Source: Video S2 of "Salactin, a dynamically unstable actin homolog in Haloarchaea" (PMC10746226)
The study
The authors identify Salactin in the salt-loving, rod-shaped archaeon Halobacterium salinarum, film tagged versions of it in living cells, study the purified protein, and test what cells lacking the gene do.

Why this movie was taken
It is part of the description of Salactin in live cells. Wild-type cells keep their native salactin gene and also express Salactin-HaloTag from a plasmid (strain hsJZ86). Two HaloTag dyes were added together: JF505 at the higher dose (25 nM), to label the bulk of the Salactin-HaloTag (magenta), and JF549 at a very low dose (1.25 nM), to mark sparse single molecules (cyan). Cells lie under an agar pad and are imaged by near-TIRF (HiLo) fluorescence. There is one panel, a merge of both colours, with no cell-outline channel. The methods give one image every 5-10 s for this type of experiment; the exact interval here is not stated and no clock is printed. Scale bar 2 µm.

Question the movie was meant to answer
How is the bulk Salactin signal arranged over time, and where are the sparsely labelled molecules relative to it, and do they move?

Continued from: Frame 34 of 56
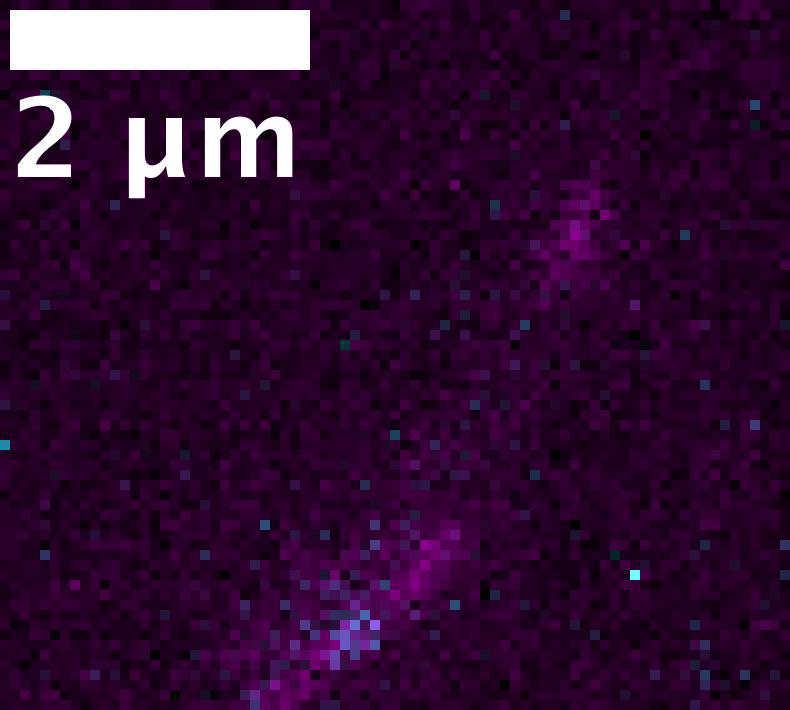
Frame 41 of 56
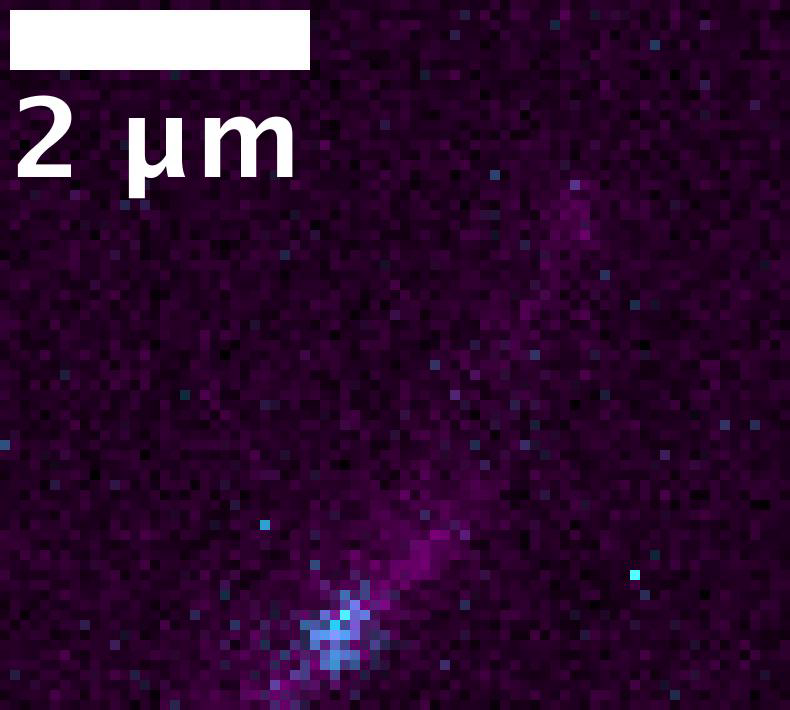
The regrown Salactin polymer lengthens only very slowly now. Its inner tip gains about 0.15 µm over these seven frames, a rate several times lower than during the regrowth just before, and it ends about 1.2 µm ahead of the rear JF549 mark with no second collapse. The mark brightens abruptly in frame 35 and persists through the current frame, drifting at most about 0.1 µm, so the labelled molecules are probably held in a polymer that does not slide. The return at the same place makes permanent bleaching a poor explanation for the weakening in frame 34; a dye leaving a dark state or a fresh labelled subunit binding there fits better. Such repeated recovery also leaves open a fixed site that exchanges molecules, rather than one set of subunits held throughout.

The bulk patch at the presumed pole fades to about half, while the streak keeps most of its bulk signal. General bleaching of JF505 would dim both, so the patch itself is probably losing Salactin or drifting out of the illuminated layer. No JF549 spot persists at the pole or tip to reveal new binding there.

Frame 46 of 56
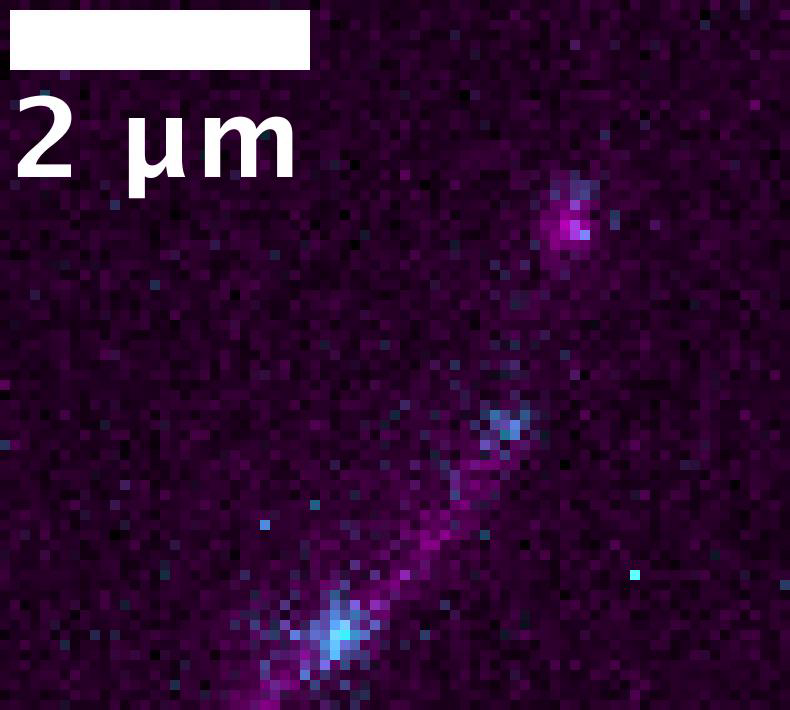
Salactin speeds up its growth at the inner end of the polymer, with the clearest separation yet between a fixed landmark and an advancing tip. The rear JF549 mark stays within about 0.1 µm while the bulk tip goes from roughly 1.2 to 1.8 µm ahead of it, a little unevenly. A sliding polymer would have carried the mark along, so subunits are most likely being added at or near this end. At about 0.1 µm per frame, this is some five times faster than over the preceding frames. JF549 is scattered around the tip in frame 45 and compact there now, as expected if labelled subunits have just joined, though one frame cannot show that they are held.

Bulk Salactin near the presumed pole also brightens more than twofold from about frame 43, with JF549 flickering on its outer side. The earlier fading of that patch was therefore reversible, so focus changes or Salactin exchange must contribute. A focus change could also have revealed part of the polymer's front, but the steady lengthening favours growth.

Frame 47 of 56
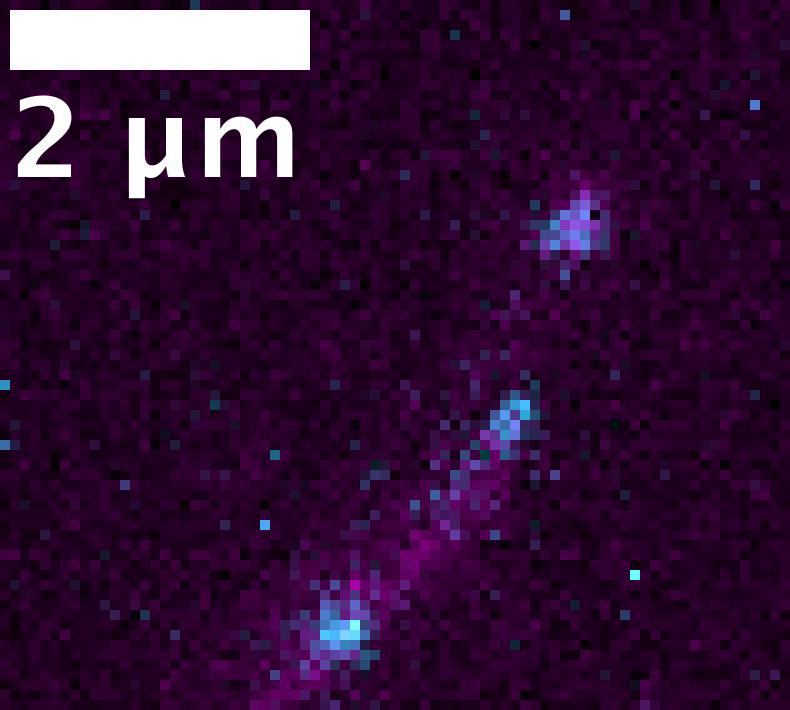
Salactin now seems to retain labelled molecules at the front of the regrown polymer. The JF549 spot at the tip lasts into a second frame, brighter and drawn out along the streak's axis, with its centre within about a pixel of where it was. A freely diffusing subunit would probably not stay so well placed, so this supports the earlier hint that labelled subunits had joined there. The elongation and the weaker JF549 trailing back along the streak could mean several subunits spaced along the new segment, or mobile ones passing by it. The rear mark is equally steady and the gap between the two marks widens by no more than a pixel, so the polymer is not sliding, and this single step shows no clear further growth.

At the presumed pole, JF549 has risen abruptly and now overlaps the bulk patch instead of flickering on its outer side. Labelled Salactin may have been captured there, but dyes switching on would look the same. No path links it to the tip.

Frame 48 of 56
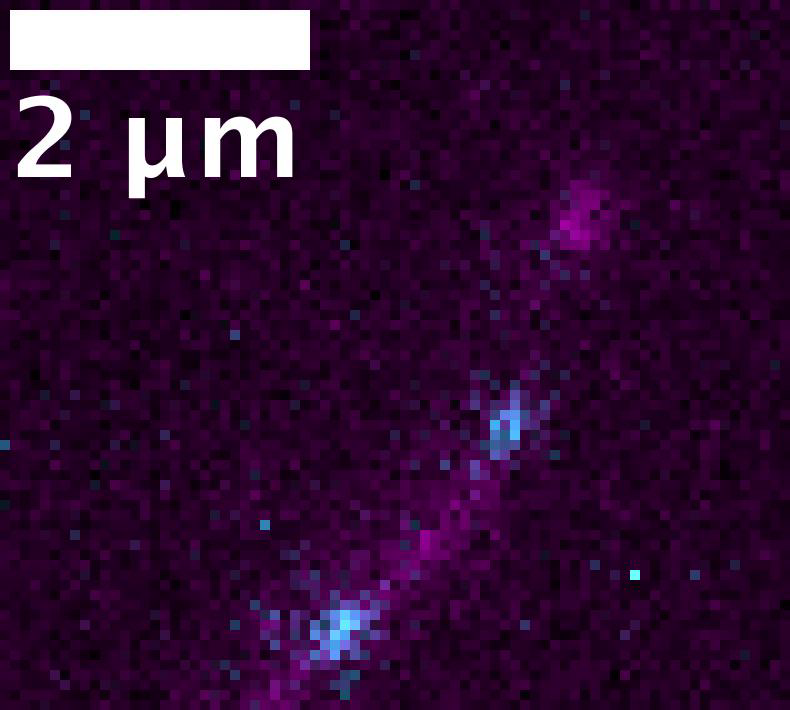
Salactin at the front of the regrown polymer keeps its labelled molecules for a third frame, while the presumed pole loses its JF549 all at once. The tip mark moves back by only about a pixel (under 0.1 µm) and the rear mark stays put, so the gap between them hardly changes. Subunits bound in one non-sliding polymer would behave this way. The tip mark sits at or just ahead of the clearly visible bulk streak, which does not advance, so growth appears slow or paused again.

The weaker JF549 that trailed behind the tip is mostly gone, favouring mobile or briefly bound subunits over a row of stably incorporated ones.

At the pole, a compact bulk patch remains, so the JF549 loss is not disassembly of the whole pool or simple focus loss. Stable capture there now looks less likely, though dyes going dark on held molecules remain possible. The tip mark does not clearly brighten, so nothing shows transfer to it.

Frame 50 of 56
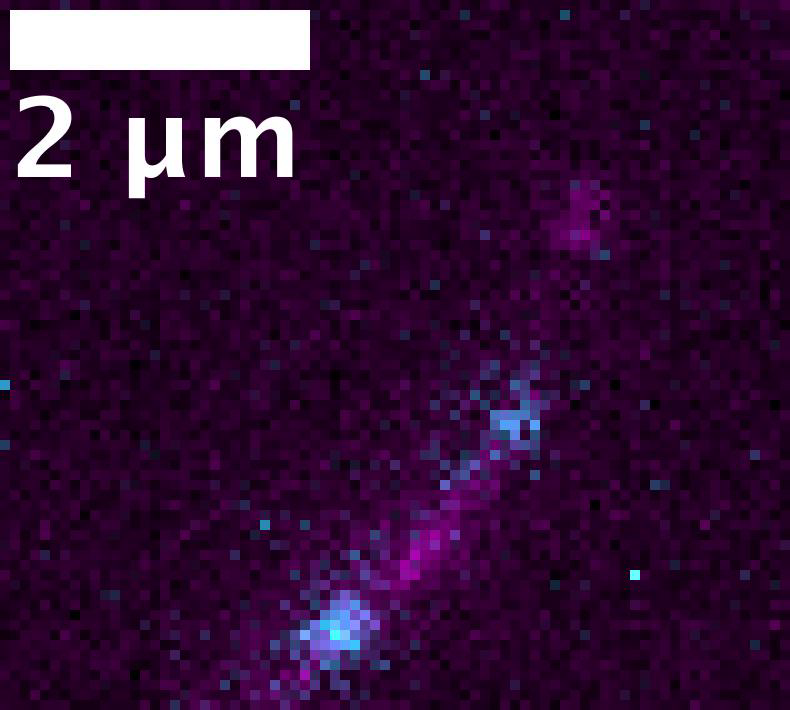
Salactin keeps labelled molecules at both landmarks while bulk polymer now runs more continuously between them. The tip mark has lasted through five frames. It loosens in frame 49 without losing much signal, then partly sharpens again, and the rear mark stays in place. The distance between them changes by less than 0.1 µm, so there is no sign of growth between the marks or of sliding. Bulk signal now reaches the tip mark, so the labelled subunits there are probably attached to the polymer's front rather than held ahead of it.

JF549 has reappeared in a sparse line just behind the tip, beside the bulk streak, so the trail I called mostly gone in frame 48 recurs. Mobile subunits passing along the polymer, or binding its side briefly, could produce this, as could blinking of bound ones.

The presumed polar patch dims while the streak brightens. Uniform bleaching cannot explain that, but focus or exchange could, and no transfer is visible.

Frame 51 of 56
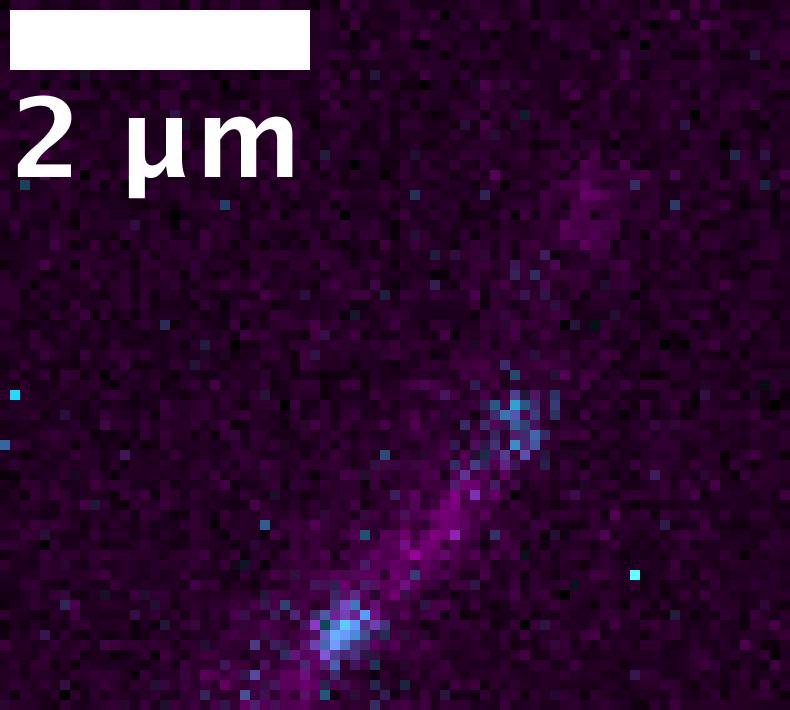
The Salactin polymer holds its length while JF549 fades at both of its marked sites. The tip mark drops from a compact spot to a loose, dim group and the rear mark loses a similar share, roughly a third each, and both stay within 0.1 µm of where they were. The distance between them is unchanged, so the polymer again neither slides nor clearly grows. Bulk signal still runs from the rear mark almost to the tip, more evenly than before, so this is not a collapse like that around frame 27, which removed bulk and tip mark together. Dyes blinking or bleaching on held subunits would explain the fading most simply; loss of a few subunits from the end could explain the tip but not the rear mark, and a slight focus change could dim both.

The JF549 line beside the streak has thinned, again favouring brief binding or blinking. The presumed polar patch is still present but more diffuse, and the few faint JF549 signals between it and the tip form no track.

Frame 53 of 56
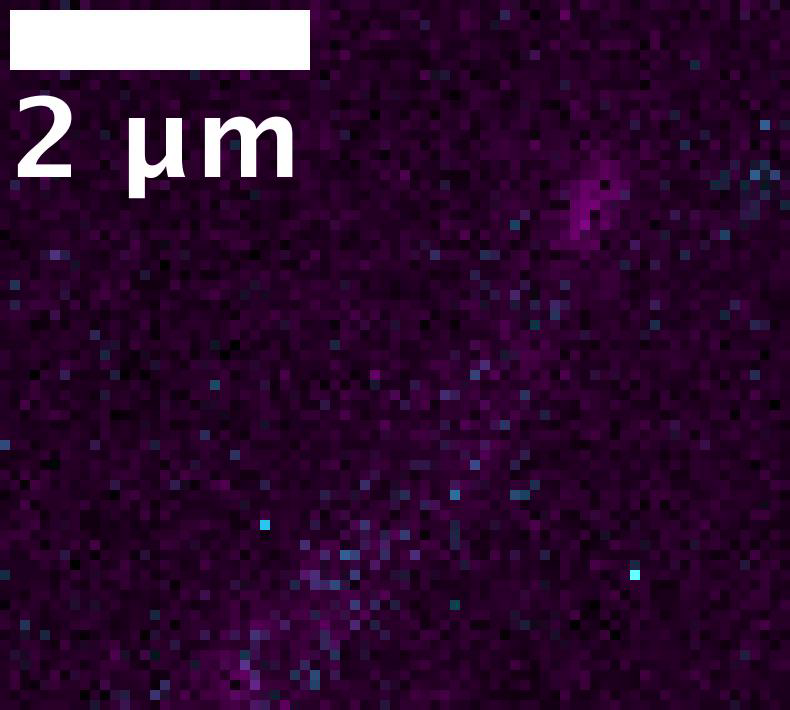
The Salactin polymer collapses a second time, and more completely. It is still intact in frame 52, with bulk signal running between the two JF549 marks. One frame later the whole visible streak, more than 2 µm, is gone along with both marks, leaving only diffuse bulk. Growth spread over many frames followed by loss within about one is the strongest support yet for dynamic instability.

The rear mark survived the first collapse but vanishes with the polymer now, so its molecules were probably incorporated subunits; this weakens the fixed exchanging site I had left open. Independent bleaching of both marks would not remove the bulk too. Dim JF549 is scattered along the former track, but no more of it than before the collapse away from the marks, and the bulk haze beside the track does not rise either. The freed subunits are therefore not directly seen; they probably spread thinly through a cell that continues out of view and out of the illuminated layer.

The presumed polar patch is unchanged through the collapse, which argues against general focus loss; local tilting remains possible. It had already brightened in frame 52, so that rise is not freed Salactin. The JF549 beyond it also first appears in frame 52, before the collapse, so it need not be released material.

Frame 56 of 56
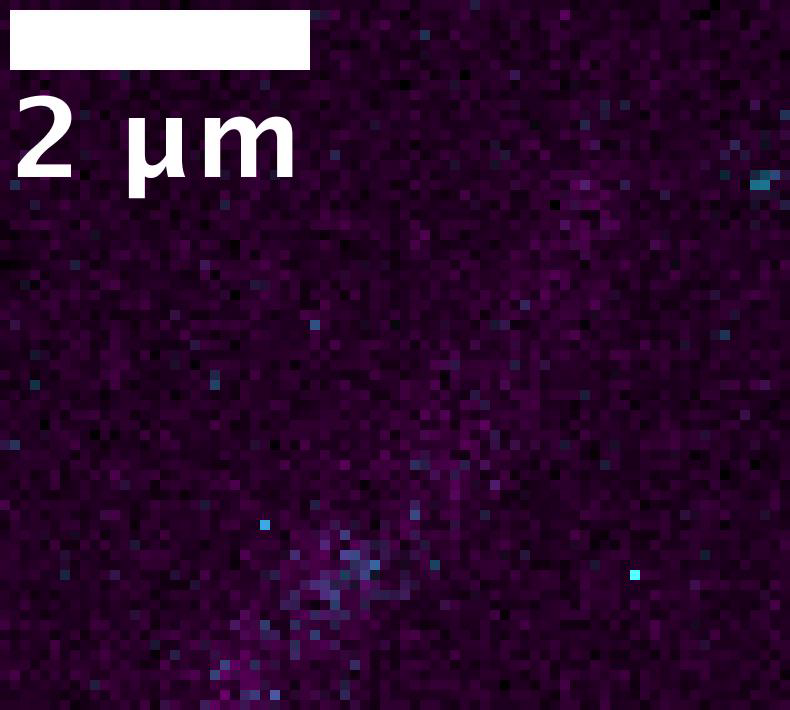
Salactin does not rebuild the streak in the three frames after the second collapse. With the streak gone, a faint bulk haze about 0.8 µm wide, broader than the streak was, runs from the cut-off end toward the accumulation at the far end. This is as expected of unassembled subunits filling a rod-shaped cell, with the streak having lain along one side of it, and it is the best evidence here that the patch sits at this cell's pole. The haze does not brighten, so no build-up of freed subunits is seen. JF549 stays loose along the former track, forms a diffuse cloud in frame 55 and is somewhat tighter now, nearly half a micrometre ahead of where the rear mark was. This could be slow-moving oligomers or the start of new assembly, but these frames cannot show binding.

At the pole, JF549 flashes onto the bulk patch in frame 54 and is mostly gone by 55, so any capture was brief or the dye went dark. The bulk patch holds through frame 55, then falls to roughly a third within one frame while the haze stays as bright. A small polymer there may have disassembled as abruptly as the streak, though local focus loss looks similar. The JF549 beyond the pole persists without bulk Salactin, so it probably lies outside this assembly.

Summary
Salactin behaves here as a dynamic polymer, probably a bundle of filaments, that lengthens slowly at its inner end, holds its subunits in place, and then falls apart suddenly. The interval is not stated; at 5-10 s per image, the movie would span roughly 5-9 min. A bulk Salactin streak is present from frame 1 and creeps toward a second accumulation near a cell pole, gaining about 0.6-0.7 µm by frame 19. It then holds until about 1-1.3 µm is lost between frames 26 and 27. A remnant regrows by about 0.5 µm over frames 27-34, slows to a creep, and speeds up again in frames 41-46, reaching about 1.8 µm ahead of a fixed JF549 mark. Between frames 52 and 53 the whole visible streak, more than 2 µm, disappears, and it is not rebuilt by frame 56. Growth ran at about 0.02-0.1 µm per frame, whereas each collapse removed 1 µm or more within one. Slow growth with abrupt loss resembles dynamic instability, known from bacterial ParM [PMC3794156]. In the study's other movies, Salactin streaks also extend inward from cell poles over many frames and vanish within about one. That makes tilting out of the illuminated layer less likely here, though ATP state is unseen and severing cannot be excluded.

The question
The movie answers this partly. Bulk Salactin forms a streak that grows, collapses, regrows and collapses again (frames 1-19, 26-34, 41-46, 52-53), plus a compact patch that the faint haze in frames 53-56 places at the end of the same rod. The longest-lasting JF549 marks lie on the streak: one well behind the tip (seen from frame 16 to 52, with flicker) and others at the tip (frames 19-26 and 45-52). Along the streak they move by no more than about 0.1 µm, with a slow sideways drift of about 0.15 µm at the rear mark, so bound molecules hardly move while the bulk tip advances. This favours end growth over sliding. It does not by itself exclude treadmilling, in which individual subunits also stay still [PMC11473364]; that would need the far end, which is out of view. What is seen is loss of the growing end itself. Other JF549 signals are brief or scattered, probably mobile molecules or blinking dyes, and neither they nor the bulk haze rise after the second collapse, so freed subunits are not directly seen. No single molecule is tracked joining or leaving.

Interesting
1. In the first collapse, the surviving part also lost about a quarter to two-fifths of its bulk signal while its JF549 mark did not dim, and it then regrew. Several filaments in a bundle may collapse independently, with a shorter one surviving as the base for regrowth. Confidence is moderate for partial loss and regrowth, low for the cause. Test: film many collapses with a membrane marker, look for stepwise intensity loss, and compare an ATPase-dead Salactin.

2. The polar patch stayed through both collapses, faded by half in frames 34-41, more than doubled by frame 46, and fell sharply at frames 49 and 56. None of these changes coincides with a collapse, so the patch could be a separate short polymer or a nucleation site with its own cycle. Confidence is low, because focus affects it. Test: 3D imaging with a pole marker, and photobleaching the patch to measure exchange.

3. The rear JF549 mark grew several-fold brighter between frames 16 and 50 while the bulk there did not, with sudden flashes and dips at frames 24-25 and 34-35. One bound molecule would not do this, so several labelled subunits may have joined at or beside that site, or dyes blinked on. Confidence is low. Test: measure blinking of the same dye in fixed cells, and image purified labelled filaments.

